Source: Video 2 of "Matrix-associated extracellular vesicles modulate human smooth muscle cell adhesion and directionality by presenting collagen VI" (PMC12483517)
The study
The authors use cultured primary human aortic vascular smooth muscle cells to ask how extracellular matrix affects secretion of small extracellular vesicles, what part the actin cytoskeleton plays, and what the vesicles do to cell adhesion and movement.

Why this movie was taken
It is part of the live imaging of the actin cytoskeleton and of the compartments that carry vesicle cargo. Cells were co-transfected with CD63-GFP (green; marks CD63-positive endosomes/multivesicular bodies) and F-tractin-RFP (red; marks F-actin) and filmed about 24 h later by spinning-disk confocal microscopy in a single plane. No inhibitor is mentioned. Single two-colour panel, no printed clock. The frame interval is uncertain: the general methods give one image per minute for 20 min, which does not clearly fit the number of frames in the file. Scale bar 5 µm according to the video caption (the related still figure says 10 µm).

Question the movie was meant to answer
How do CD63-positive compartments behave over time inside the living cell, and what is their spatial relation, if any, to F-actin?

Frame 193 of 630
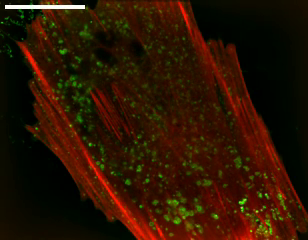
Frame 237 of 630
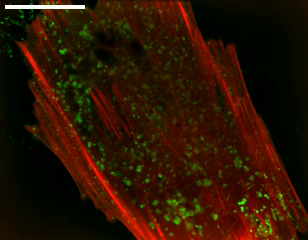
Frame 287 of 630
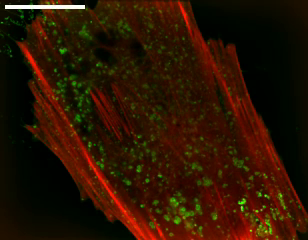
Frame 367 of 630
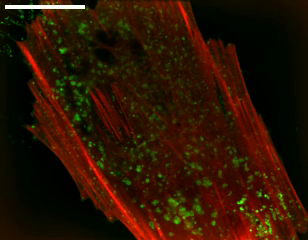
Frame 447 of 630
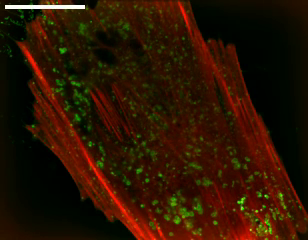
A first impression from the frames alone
The comet stalls at the margin, then re-ignites and moves a CD63 punctum inward, away from the cell edge. Seen: the streak shrinks to a spot with a stationary CD63 punctum. F-tractin then flares on it and lengthens behind it, the punctum moves inward, and it stops once the actin has faded. Movement that begins and ends with the actin is the strongest evidence in the movie for actin-driven transport of a CD63 compartment. Inference: nucleating activity stays on the vesicle through a pause and can re-form with the opposite polarity. If so, branched actin could carry multivesicular bodies away from a secretion site as well as toward it.

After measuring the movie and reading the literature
Stalled vesicle regrows actin, then backs inward
In one event in one cell, a CD63-labelled particle led by an actin comet stops near the cell edge with little actin left, gains a new actin flare before it moves again, and backs up along its own track with the new tail on the opposite side.

This rests on one event in one cell, and the causal test is missing: no movie of the paper pairs CD63 and F-actin with an inhibitor, and none of the three others pairs them at all.

What is seen is clear. A CD63 punctum at the tip of an actin comet slows as it nears the lower right margin, stalls, and returns inward; the kymograph shows one unbroken line. Tracking places the stall at frames 253-287, with movement of at most 0.22 px, and an inward run of 15.3 px at frames 291-335, after which it parks. Nearby puncta stay close to fixed. Actin on the punctum is low but not absent in the stall, is rising by frame 271, and has more than doubled by frame 287, before the first step at frame 291. As the punctum leaves, the actin mass lies behind it on the margin side, so the tail has reversed. It stops as local actin disappears, while CD63 brightens, which excludes bleed-through. Of 1323 CD63 tracks, only this one covered 10 px or more in 13 steps, although faster runs would escape the tracker.

Several measurements cut against a simple actin motor. The particle sat still with more actin than it had during its last 5 px of travel, and it sped up briefly at frame 321 while actin was falling. The flare mostly stays at the stall site. The lag peak is broad. The same comet turned earlier, at about frames 145-163, again with the tail changing side, but there CD63 was already backing up before total red signal rose. So the tail swaps at 2 of 2 turns, but actin leads at 1 of 2. The inward leg also retraces the outward leg within 0.42 px, as a channel or a motor track would produce. I put actin-driven restart at about 70% and motor involvement at 20%.

Not shown: that the actin is branched, that the punctum is a multivesicular body, that the margin is a secretion site, or that nucleating activity stays on the vesicle. The earlier turn occurred away from the stall site, so reversal need not concern secretion.

The paper uses this comet as its example of propulsion, but Figure 2C shows only the outward leg, and the passages read stress anterograde transport. Vesicle comets and actin-dependent inward movement of endosomal material are known. What remains new is one CD63 compartment rebuilding a reversed comet: a new case of a known kind. It cautions against reading a comet as delivery to the surface. Next: many cells at a known frame rate, with Arp2/3 and microtubule inhibitors.

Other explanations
1. Motor transport (microtubule motor, or myosin on a stress fibre), with the actin flare coincidental or only releasing the particle; or actin starting the run and a motor finishing it: about 20%. For: exact retracing, late movement at low actin, weak lag at the earlier turn. Against: actin lead, tail polarity, stop at actin loss, no comparable run by another tracked punctum. Caveat: tracking links at most 3.2 px per step, so faster motor runs would be missed.
2. A channel between stress fibres or old-tail remnants guiding an actin-pushed particle: compatible with the best explanation, untested.
3. A cortical or endocytic-type actin flare next to the parked punctum: about 7%. Against: the same particle arrived with a comet and left with a thin red trace.
4. Artefact (drift, focus, bleed-through, duplicate frames): about 3%; checks in checks.
5. A non-endosomal actin-propelled object carrying CD63: no evidence for or against; not excluded.

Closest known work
Nearest opened: PMC12483517, the source. Same: this comet, propelling CD63 outward. Left as new: its stall, restart with reversed tail, and inward return (n=1).
PMC2921345 (opened): Toca-1/N-WASP vesicles move at about 60 nm/s with an actin comet behind; same propulsion, but overexpressed nucleators, not CD63, no reversal in the passages read.
PMC3098849 (opened): actin and cortactin give endosomes motile force; after latrunculin washout vacuoles translocate towards the nucleus. Inward actin-dependent movement is thus known; no comet restart in the passages read.
PMC6199335 (opened): cortactin controls EV release, CD63+ MVBs lie near invadopodia; no comets on MVBs in the passages read.
PMC10662051 (abstract only): motor vesicles run, pause and reverse, the rival mechanism.
PMC3728924, PMC3891563 (search openings only): pathogen comets.
Taunton 2000, cited by the source for Xenopus endosome tails, was not opened and may contain reversals.

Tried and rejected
Could not be run: Arp2/3 or microtubule inhibition, many cells, true frame rate. These are the first reader's own tests beyond the kymograph and lag.
Rejected: drift, bleed-through, confusion with the adjacent static CD63 spot, focus loss (CD63 amplitude steady or rising). Duplicate frames limit timing but do not make the lag.
Narrowed: actin did not fully vanish in the stall; movement does not simply scale with actin; an actin lead is seen at 1 of 2 turns.
Whole-field red search: one long looping trace, this comet. Two compact late red spots, near (180,60) and (30,20), also appear and were not followed, so "only comet" means only extended comet track.
A possible further turn at about f81-99 was not counted because the CD63 head was not resolved.

